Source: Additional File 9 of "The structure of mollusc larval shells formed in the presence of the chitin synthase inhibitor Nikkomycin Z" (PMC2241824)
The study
The authors rear larvae of the marine mussel Mytilus galloprovincialis in artificial seawater at 18 °C, with or without NikkomycinZ, a drug that competitively inhibits chitin synthase, and examine larval shells by video microscopy of live animals, polarized light and scanning electron microscopy.

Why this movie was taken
It belongs to a series of control movies (Additional Files 5-10) showing larvae of increasing age reared without the drug, used to judge whether the culture conditions support normal development. Here the larvae are 31 days old (fertilization is day 0). They are live, unlabelled and free to move; colours are not a fluorescent marker. Single view, colour video camera on an inverted microscope, 20× objective. The culture is probably the large 10 l one, but the caption does not say so. No scale bar or clock is visible in the supplied frames; real duration and frame interval are not stated.

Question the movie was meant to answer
What do untreated larvae of this age look like, how do they behave, and what developmental stage has each reached?

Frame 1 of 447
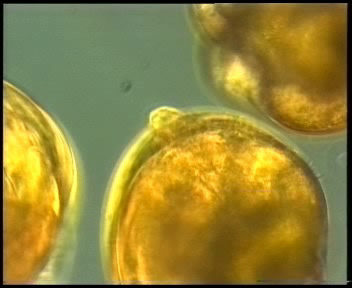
These are 31-day-old *Mytilus* larvae reared without chitin synthase inhibitor, near the age when mussels give up swimming for life on a surface. Each body lies between two hinged valves. The mantle edge enlarges them by secreting organic matrix, including chitin, in which calcium carbonate, mainly aragonite in bivalve larvae, is deposited. In veligers a ciliated velum swims and gathers algae; pedivelligers add an extensible foot for crawling, and metamorphosis discards the velum, leaving gills to feed and the mantle to lay down juvenile shell, the dissoconch. Adductor muscles close the valves and retractors pull soft parts inside. As controls, these animals test whether the culture alone supports this progression, so that defects under NikkomycinZ can be attributed to the drug.

All three animals have large, rounded shells packed with dense tissue, consistent with sustained feeding and growth. The left larva shows a pale, streaky border just outside its shell, probably the edge of a spread velum. The central one has a clear rim outside its darker body, possibly new shell at the margin or the offset edge of the other valve. A small rounded lobe projects there, perhaps a foot tip, mantle fold or shell irregularity. Short hairs stand on the same shell's far outline; they could be cilia or growth attached to the shell. The upper larva has a notched outline with a bright tissue patch behind it. A single frame cannot settle the stage of any of them.

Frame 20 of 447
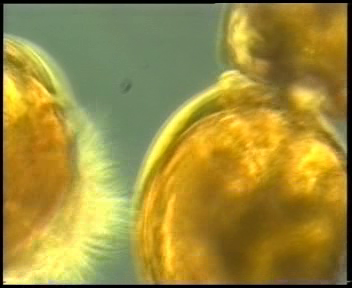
The left larva is using a spread velum, so it has not yet completed metamorphosis and is a veliger or pedivelliger; no foot is visible to decide which. As it turns and its shell edge slides past, a broad lobe fringed with long cilia comes into view beyond the valves. Further unfolding may add to this, but rotation alone could expose most of it.

In bivalve veligers, dynein-driven bending of such cilia propels the larva and captures algae. Here the central larva moves off slowly at first, then faster as the fringe comes close to its shell, and at the same time turns nearly 20 degrees the opposite way to the left larva, as one gear wheel turns another. The upper larva also turns and moves away. Ciliary flow or contact probably pushes them, though their own hidden cilia could contribute. The central larva's small lobe travels with its shell margin without extending, so it gives no evidence of crawling.

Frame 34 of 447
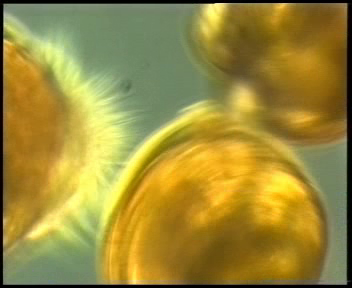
The left larva keeps its velum out and working. As it rotates, the ciliated arc sweeps up along the shell margin until its lower border also comes into view, so turning explains most of the change without further unfolding. The long cilia splay out in tufts. In bivalve veligers, the swimming cilia of the outer velar band are compound bundles, but these frames are too sparse to resolve strokes or beat waves.

The central larva rocks away, pauses, then reverses and accelerates toward the velum, its rotation reversing too, while the upper larva swings the same way. Pushing by the left larva's cilia, as I suggested earlier, cannot alone explain that return. Recirculating flow, collision between the two shells, or their own hidden cilia could contribute. The central larva's small lobe disappears beside the upper larva and reappears with the returning shell rim, so it was probably covered rather than withdrawn. The pale projection between these two follows continuously from the bright patch in the upper larva's notch, so it is more likely tissue behind that shell's indented margin than a foot or velum. Neither animal's stage is resolved.

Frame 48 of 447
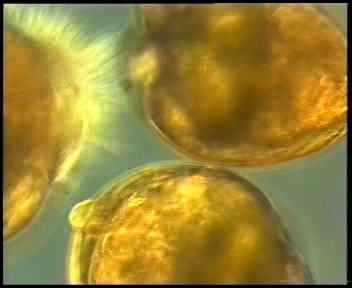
The central and upper larvae turn in opposite directions, like meshed gears, so both facing shell margins move toward the left larva's velum. Most of this happens early, and the animals then slow to a drift with their shells nearly touching. Flow drawn through the gap by that velum, or shell-on-shell rolling, would explain the pairing better than independent swimming, though hidden cilia could still contribute. The left larva keeps its ciliated lobe spread while turning so the fringe swings upward, with no sign of retraction at close quarters.

The pale projection now clearly belongs to the upper larva. It turns with the shell, and a faint clear rim seems to lie around or outside it, so it may be tissue within the margin rather than an extended foot. The central larva's lobe becomes a rounder knob beyond its shell; slight protrusion is possible, but rotation into profile and sharper focus could do the same. Neither animal shows crawling, so their stages remain open.

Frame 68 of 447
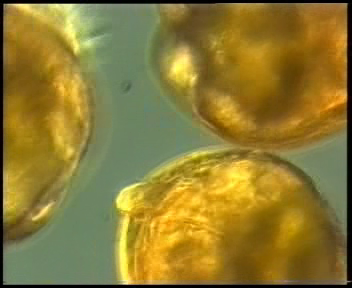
The left larva keeps turning at a fairly steady pace and carries its working velum away from its neighbours. The fringe's lower border slides up along the shell together with the internal tissue, while smooth, cilia-free margin comes into view behind it. Long ciliary bundles still project at the trailing end, so rotation explains the loss better than withdrawal by the velar retractors, though partial folding out of view remains possible.

The upper larva turns slightly at first, then it and the central larva nearly stop relative to each other as the fringe leaves. That fits the velar current having driven them, without proving it. All three later jump sideways together, probably because the stage was moved; some shared shifts I attributed to flow earlier may have the same cause.

The upper larva's pale projection stays inside a continuous clear rim, supporting tissue behind the shell margin rather than an extended foot. The central larva's knob neither lengthens nor probes, so neither animal's stage is settled.

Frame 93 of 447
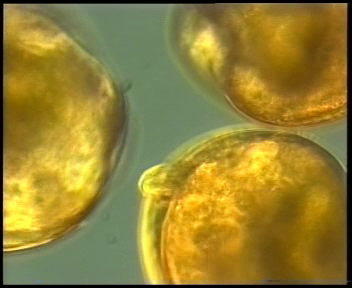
The left larva keeps spinning the same way, so its cilia are probably still driving it although the velum has now been carried out of view. An animal this small and slow has almost no momentum in seawater, so it should stop nearly as soon as propulsion stops. Instead, a bright patch of tissue near its shell edge climbs steadily from the lower flank to mid-flank, and the last ciliary tufts disappear as part of that turn. Velar retraction therefore looks unlikely, but can't be excluded. The margin following behind is smooth, with a blunt shoulder, perhaps approaching the hinge side.

The central and upper larvae stay put relative to each other, apart from a shared shift during brief blurring, most likely stage or focus adjustment. Their continued stillness fits the idea that the velar current drove their earlier turning. Faint hair-like projections beside the gap hold the same position and form on the central larva's shell, whereas the left larva's ciliary bundles look different from frame to frame. They are therefore more likely bristles or growth attached to the shell than beating cilia. Its knob shows a sharper outline without lengthening, so there is still no sign of a probing foot.

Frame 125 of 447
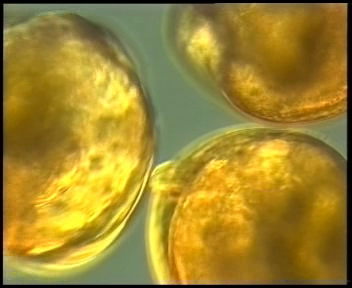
The left larva keeps turning and advances until its shell meets the central larva's knob, so propulsion continues with the cilia out of view. Its tissue climbs the flank steadily, and the push looks mechanical: the central larva hardly moves while the gap closes, then shifts away and tilts slightly once the shells meet. The tilt is what a rising flank would cause by rubbing or dragging water through the narrow gap. The upper larva moves only slightly.

The knob becomes blunter but moves about as far as the tissue beside it, so compression or a change of focus is more likely than active withdrawal. It still shows no foot-like probing.

The left larva's dark, blunt shoulder passes up the flank first and a clear, layered margin follows outside its tissue. The lines may be growth increments or the offset edges of two valves. Their smooth curve looks like free, growing shell edge. The shoulder lies nearly opposite the velum on this body, so it may still be the hinge or umbo, with the free edge coming round behind it. The larva's stage remains veliger or pedivelliger.

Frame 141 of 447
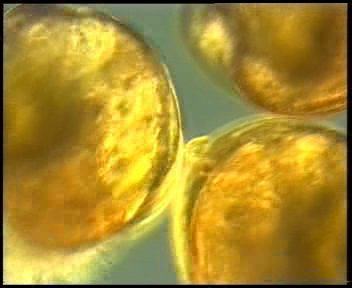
The left larva still has its velum out: as it keeps turning, a pale, streaky fringe emerges beneath its shell and spreads along the lower margin. The fringe appears on the side rotation would bring into view, so this is probably the velum coming back around, or its other end, rather than fresh unfolding. That supports continued ciliary drive while the fringe was hidden and further weakens retraction. The layered clear margin leads straight toward this fringe, as expected if it is the free valve edge, where the velum emerges.

As its flank climbs, the larva presses against the central one, whose knob is carried away and upward while its internal tissue swings the opposite way around. This gear-like counter-rotation fits shell contact or dragged water. The upper larva barely moves until a late shift shared by all three, probably stage motion. The knob becomes narrower and partly overlapped at the contact, without foot-like probing, so the stages remain unresolved.

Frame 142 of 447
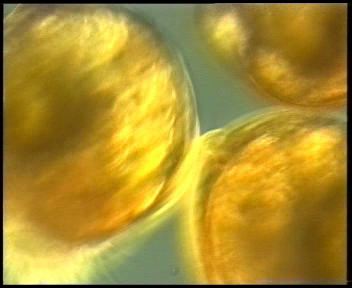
The larvae do essentially nothing new in this single-frame step. All three, with their internal tissue, jump by nearly the same amount in the same direction, which fits stage movement better than swimming, since separate animals driven by their own cilia would not move in such close register. The contact between the left and central larvae is carried along intact.

The tissue is smeared along the direction of the jump, so fine structure is not much better resolved than before. The pale fringe under the left larva ends in faint hair-like projections that run across the smear rather than along it, as velar cilia would, so the velum is probably still outside the valves. One frame cannot show whether those cilia are beating.

The central larva's knob appears to run into its clear shell rim, but the same smear would blur that boundary, so I would not read the change as tissue being squeezed or withdrawn. The knob could be part of the shell margin rather than a foot, and the stages remain unresolved.

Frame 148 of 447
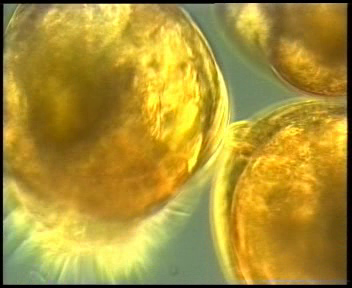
The left larva's velum is fully out, and its cilia are probably still driving the slow turn. The ciliated border climbs along the lower shell margin toward the central larva, well beyond the drift shared by all three animals, which is probably stage motion and also brings more of the velum into view. The internal tissue rises with it, so rotation explains the change better than fresh unfolding. The broad fringe is now sharp enough to show long, straight rays splayed around the lobe, probably compound bundles of cilia. This confirms a spread velum, maintained despite contact with a neighbour, though the stroke itself is not resolved.

The left larva advances slightly farther than its neighbours, keeping its shell pressed against the central larva's knob. The knob shows fine streaks converging near the contact, which could be folds, cilia or shell lines, but it does not extend. A working velum at 31 days shows that this control has not finished metamorphosis; with no foot identified, veliger and pedivelliger remain possible.

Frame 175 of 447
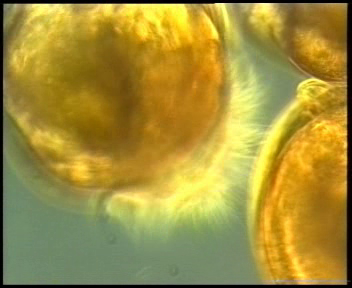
The left larva keeps its velum working, and that probably drives both its own turn and its neighbour's. The ciliated arc swings from beneath the shell to the side facing the central larva, fastest midway, while the body stays nearly in place. Smooth, clear-rimmed margin follows, and the velum's blunt trailing edge comes into view; since tissue inside turns with it, this is rotation rather than withdrawal.

The shells separate early, yet the central larva continues to move away and counter-rotate, carrying its knob up to the upper larva's shell, where it slows. This weakens shell contact as the main cause, favouring velar flow, later perhaps helped by ciliary tips reaching the central shell. The central larva's hidden cilia could still contribute.

Freed from contact, the knob keeps a rounded, folded profile and moves with the rim without probing. It therefore behaves like part of the margin, not an active foot, though its identity and that larva's stage remain unresolved.

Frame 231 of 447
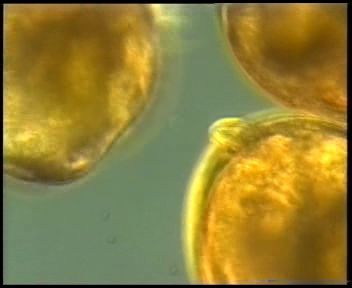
The left larva's velum is still moving water, and the flow now shows itself. A small free particle drifts slowly at first, then rises quickly through the gap toward the ciliated fringe, while the neighbouring larvae drift sideways or downward. In veligers this current both propels the animal and delivers algae, although no capture is visible. The fringe rides up with the internal tissue and almost leaves view as the larva turns, so it is being carried away rather than retracted.

The central larva keeps counter-rotating at first, then reverses. Its knob swings back away from the contact with the upper larva, fastest midway and slower once the fringe has passed. The upper larva's pale tissue meanwhile gives way to smooth rim. Velar flow is probably now turning the upper larva, which rolls the central one backward through contact or dragged water.

The knob keeps its rounded, finely lined form and runs into layered shell rim, suggesting shell or a fixed fold rather than a probing foot. The stages remain unresolved.

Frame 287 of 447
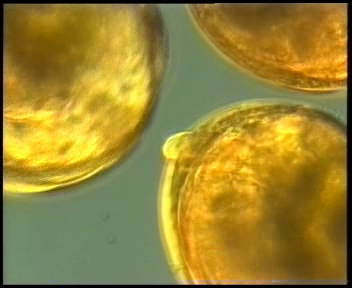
The left larva is well into a second turn in the same direction, so its cilia are probably still beating with the velum out of view. As the last of the fringe leaves, the blunt shoulder and its bright tissue patch climb the flank, followed by the layered clear margin. That order matches the previous turn, after which the velum reappeared, and argues against retraction. The spin slows by almost half in the later part of the interval, so thrust or drag has changed even though the direction has not. Sustained spinning with little forward travel suggests uneven thrust, or a body hindered by the dish or its neighbours.

After an early sideways shift shared by all three, a gap opens between the upper and central larvae, yet the central one keeps turning slowly, carrying its knob toward the left larva. This weakens my idea that the upper larva was rolling it by contact. Residual flow remains possible, as do cilia of its own that are hidden from view. The fine hairs on its outline keep their place on the shell and look attached rather than beating. The knob still shows no foot-like probing.

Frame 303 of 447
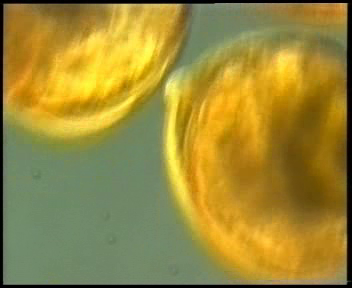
The left larva keeps turning, so its hidden cilia are probably still driving it, but at the slower rate reached late in the previous interval. Its mottled tissue climbs the flank for most of the interval and the layered margin follows, in the same order as in the previous turn. The larva also advances until its shell almost reaches the central larva's knob, another slow approach like the one that ended in contact before.

The central larva goes on rolling very slowly, at about the same rate as before, so the narrowing gap neither stops it nor drives it harder. A weak residual flow or its own hidden cilia would both fit, and nothing here separates them. Its knob neither reaches out nor pulls back as the neighbour nears, so there is still no foot-like behaviour.

The late, rapid upward sweep of all three animals is almost certainly stage movement rather than swimming, since they move together while specks, probably on the optics, stay fixed. Motion blur there hides fine detail, so the stages remain open.

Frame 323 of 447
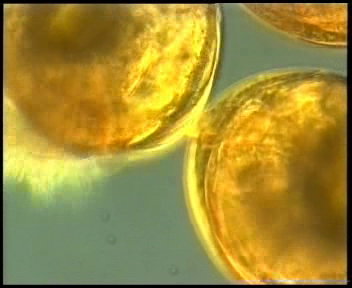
The left larva has kept its velum out through another turn, and its cilia are probably still driving it. The fringe returns beneath the shell, behind the layered margin as before, and spreads along the lower edge with straight, splayed ciliary bundles. A streaked fold in its internal tissue steepens in the same direction, so the whole body is rotating. The velum's return, roughly 180 frames after its last emergence, makes retraction while hidden unlikely, though the turn now takes somewhat longer than the one before.

The left shell closes on the central larva's knob and meets it midway, much as in the previous turn. The knob starts as a distinct rounded bulb, then becomes covered or blended with the left larva's clear rim. Overlap or slight compression explains this more simply than withdrawal. The central larva barely turns despite the contact, so rubbing alone drives it weakly. The rapid downward shift of the animals is mostly stage motion. No foot is identifiable, so the left larva remains veliger or pedivelliger, and the others stay unresolved.

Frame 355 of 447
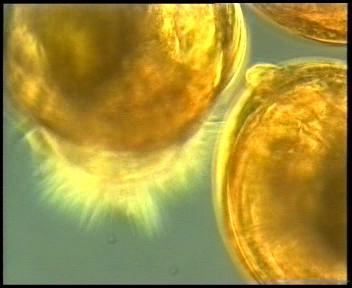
The left larva's velum is again turning its neighbour, and the timing points to cilia rather than shell contact. While the shells touch, the central larva hardly moves. Once the leading ciliary bundles swing up to its shell just below the knob, it backs away and counter-rotates faster, carrying the knob up and clear of the contact. The same sequence followed the velum's previous return, so velar flow or direct brushing by ciliary tips is the likely drive; the upper larva, farther from the fringe, shifts much less.

The left larva advances and turns steadily, its streaked internal fold becoming upright as the velum comes round. Nearly the whole fringe is now in profile, including its blunt trailing end, with lobe tissue between the shell and the splayed bundles. No foot is visible, so it could still be a veliger or a pedivelliger.

The knob reappears as the same rounded bulb, which confirms that it was covered at the contact, not withdrawn, and it still does not probe.

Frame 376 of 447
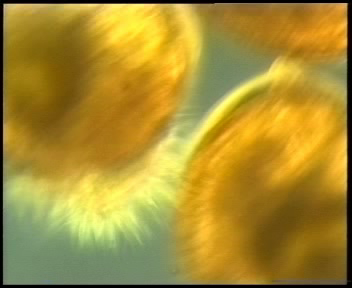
The left larva's velum keeps turning its neighbour, repeating the pattern of its previous pass. As the ciliated arc swings farther around toward the central larva, that larva backs away slightly and counter-rotates by more than 20 degrees, carrying its knob up almost to the upper shell, where the turning slows. The upper larva's outline hardly moves, but the speckled tissue inside its rim slides along in the same direction as the central larva's facing margin, about half as far. It is therefore turning the opposite way to the central larva, as if rolled by it or by the water dragged between them. With the left and central shells now separate, velar flow explains the central larva's turn better than shell rubbing. Several bundles reach the central shell and appear bent beside it, so direct pushing by cilia probably contributes, though overlap at different depths could look the same.

The trailing fringe moves along the left shell with the body while the cilia remain broadly splayed, arguing against velar retraction. Finally, all three animals sweep sideways and downward together while a speck stays fixed, indicating stage motion with blur. The knob does not probe, and no foot resolves the left larva's veliger or pedivelliger status.

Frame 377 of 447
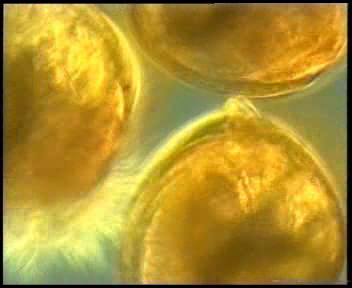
The larvae do little that can be separated from stage movement in this single-frame step. All three sweep sideways and downward together, keeping nearly the same spacing, too abruptly for the slow turning seen so far. The left larva's velum stays spread through the shift, with no sign that its retractors have pulled it in, although one frame is too short to rule out a delayed response.

With less motion blur, fine ciliary bundles arc from the velum to the central larva's shell. That supports direct brushing as a contributor to the neighbour's turning, although overlap at different depths remains possible and the beat is unresolved.

The central larva's knob sharpens into a small, finely lined peak continuous with layered clear rim on both sides, almost touching the upper shell. This favours shell or a fixed marginal fold over a probing foot. Streaks deeper in its body could be folds, gill or muscle. None identifies its stage.

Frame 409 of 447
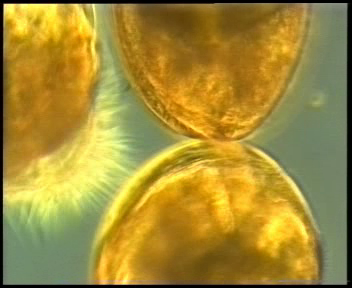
The upper larva turns quickly by itself here, and a pale fringe beside it hints that it may have a working velum too. Early in the interval a bright, finely streaked patch, like the left larva's velum in tone and texture, lies just outside its far margin, then rises out of view as the shell turns. It could be the upper larva's own velum, that of another larva behind it, or loose material; only its edge is visible. The upper larva meanwhile swings roughly 40 degrees, bringing a narrower end down against the central larva, then almost stops. That turn comes before the left larva's fringe rises alongside it, which favours cilia of its own.

The left larva keeps its velum working as its turn continues more slowly, its splayed bundles rising from beneath the shell to face both neighbours. Smooth margin gives way as the internal tissue turns with the fringe, so retraction again looks unlikely. The central larva first rolls backward, as meshed shells would, then reverses slowly once the upper one settles and the fringe sweeps its flank. Beyond them a particle drifts past nearly stationary shells, so water is moving there too.

The knob slides behind or beneath the upper larva's tip; it is probably covered, not withdrawn. The short hairs on the central larva's far margin are the fixed ones seen before. No foot is visible, so the stages remain open.

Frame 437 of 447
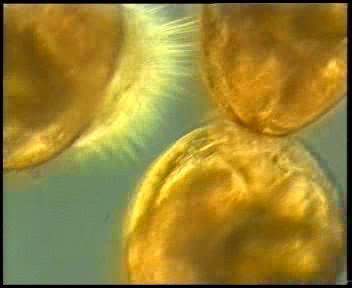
The left larva's velum now faces the upper larva and probably drives a gear-like pair of turns. Little rotates at first; then, as the fringe rises alongside the upper shell, that larva tilts so its near flank moves up with the ciliated arc. The central larva rolls the opposite way beneath it: its bright internal fold and a cluster of small rounded outlines both swing toward the left larva, mostly midway. Because this reverses the turn seen when the fringe faced the central larva, velar flow turning the upper larva, which then rolls its neighbour, explains it best. Straight bundles reaching the upper shell could add a direct push.

The trailing end of the fringe returns, followed by smooth layered margin, so the velum is again rotating, not retracting. Stage shifts bring into view the upper larva's dark inner mass, probably digestive gland. The central larva's rounded outlines could be gill or mantle folds, but do not settle its stage. No foot is visible.

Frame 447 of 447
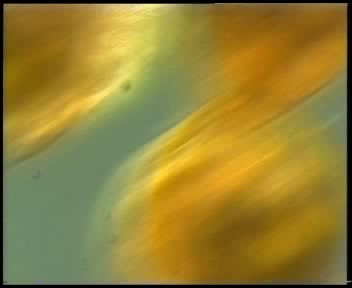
The left larva keeps turning with its velum out, so its cilia are probably still driving it as the movie ends. Between stage movements, the trailing end of the fringe continues up the shell toward the upper larva, smooth margin and mottled tissue follow, and the remaining bundles stay splayed. The central and upper larvae now scarcely turn: the curved internal fold keeps nearly the same position relative to their contact. Their quieting as the fringe leaves again fits velar flow as the main drive, although their own cilia are not excluded. A pale bump beside the contact is probably the central larva's covered knob, still without probing. The final smear is stage motion, since specks stay fixed.

This control therefore includes one larva with a working velum throughout, large-shelled but not metamorphosed at 31 days. Mussel pedivelligers can prolong planktonic life and grow further before metamorphosis [PMC5028714], so this need not mean poor culture. With no foot identified, it may be a veliger or pedivelliger. The upper larva may also have a velum, if the fringe glimpsed beside it was its own; the central one remains unstaged.

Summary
Mussel larvae swim and feed with the velum, a ciliated lobe spread beyond the shell. The left larva probably drives most of what is seen. Its fringe of long ciliary bundles is at the edge of view in frame 1, faces its neighbours by 20-48, is carried from view by 93, returns beneath the shell by 141, nearly leaves again at 231 and is back by 323. Internal tissue turns with it, so the velum is being rotated, not retracted, and it stays out despite shell contact. The spin keeps one direction but slows: the first full turn takes about 165 frames (30-195), the next about 230 (195-428). The neighbours respond in a repeated order. As the leading fringe reaches the central larva, that larva counter-rotates (1-25, 145-193, 337-373). When the fringe faces the upper larva, the upper one turns and the central one rolls back (25-48, 193-213, 417-433). Velar flow, perhaps with ciliary brushing and shell rolling, best explains this. One turn does not fit: the upper larva swings about 40 degrees at 377-393, before the fringe reaches it, with a pale, streaked fringe beside its own far margin. Abrupt shared shifts, including the final smear, are stage motion. No larva crawls or probes with a foot.

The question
The movie answers partly. Untreated 31-day larvae have large, smooth-rimmed shells packed with tissue (frames 1, 93), spanning roughly 1.5 times the 12-day control and about as much as the 36-day one, if the stated 20× objective means equal scale. One actively uses a velum (frames 20, 148, 175, 355), so it has not completed metamorphosis; without an identifiable foot it may be a veliger or pedivelliger. The upper larva may have a velum too (378-388), but only the edge of that fringe is visible. The central one shows neither velum nor crawling and remains unstaged: a velum or foot could be withdrawn or hidden. The 36-day control, by contrast, shows a long foot reaching far beyond the shell and no velum. The culture therefore supports large shells and a working velum to this age. Three larvae, with no scale bar or clock, cannot establish growth rate or normal timing of metamorphosis.

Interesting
1. A working velum seems to turn neighbouring larvae like gears, first one way and then the other as the fringe passes (frames 1-48, 145-213, 337-373, 417-433). Crowding might thus alter swimming or feeding. I am moderately confident; the upper larva's own cilia probably contribute at 377-393. Tracer particles and high-speed imaging, with the neighbours replaced by empty shells, would test this.

2. The central larva carries a rounded, finely lined knob continuous with its clear rim (frames 93, 175, 355, 377), and about a quarter turn away a patch of short hairs that keep their place on the shell (frames 1, 93, 388). The knob never probes, so it could be a local shell irregularity, a fixed mantle fold or attached material; the hairs look like attached growth or bristles rather than beating cilia. I am fairly sure the knob is not an active foot, but unsure what either is. A shell defect in a control would matter to this study; polarized light and electron microscopy of the same animal would decide.

3. The left larva spins one way with little forward travel, slows on its second turn, and keeps its velum out during contact. Asymmetric thrust could explain the spinning, drag against the dish or the crowded shells the slowing, and a high retraction threshold the tolerance. All are guesses. Beat mapping in free and confined larvae, and graded touch, would test them.

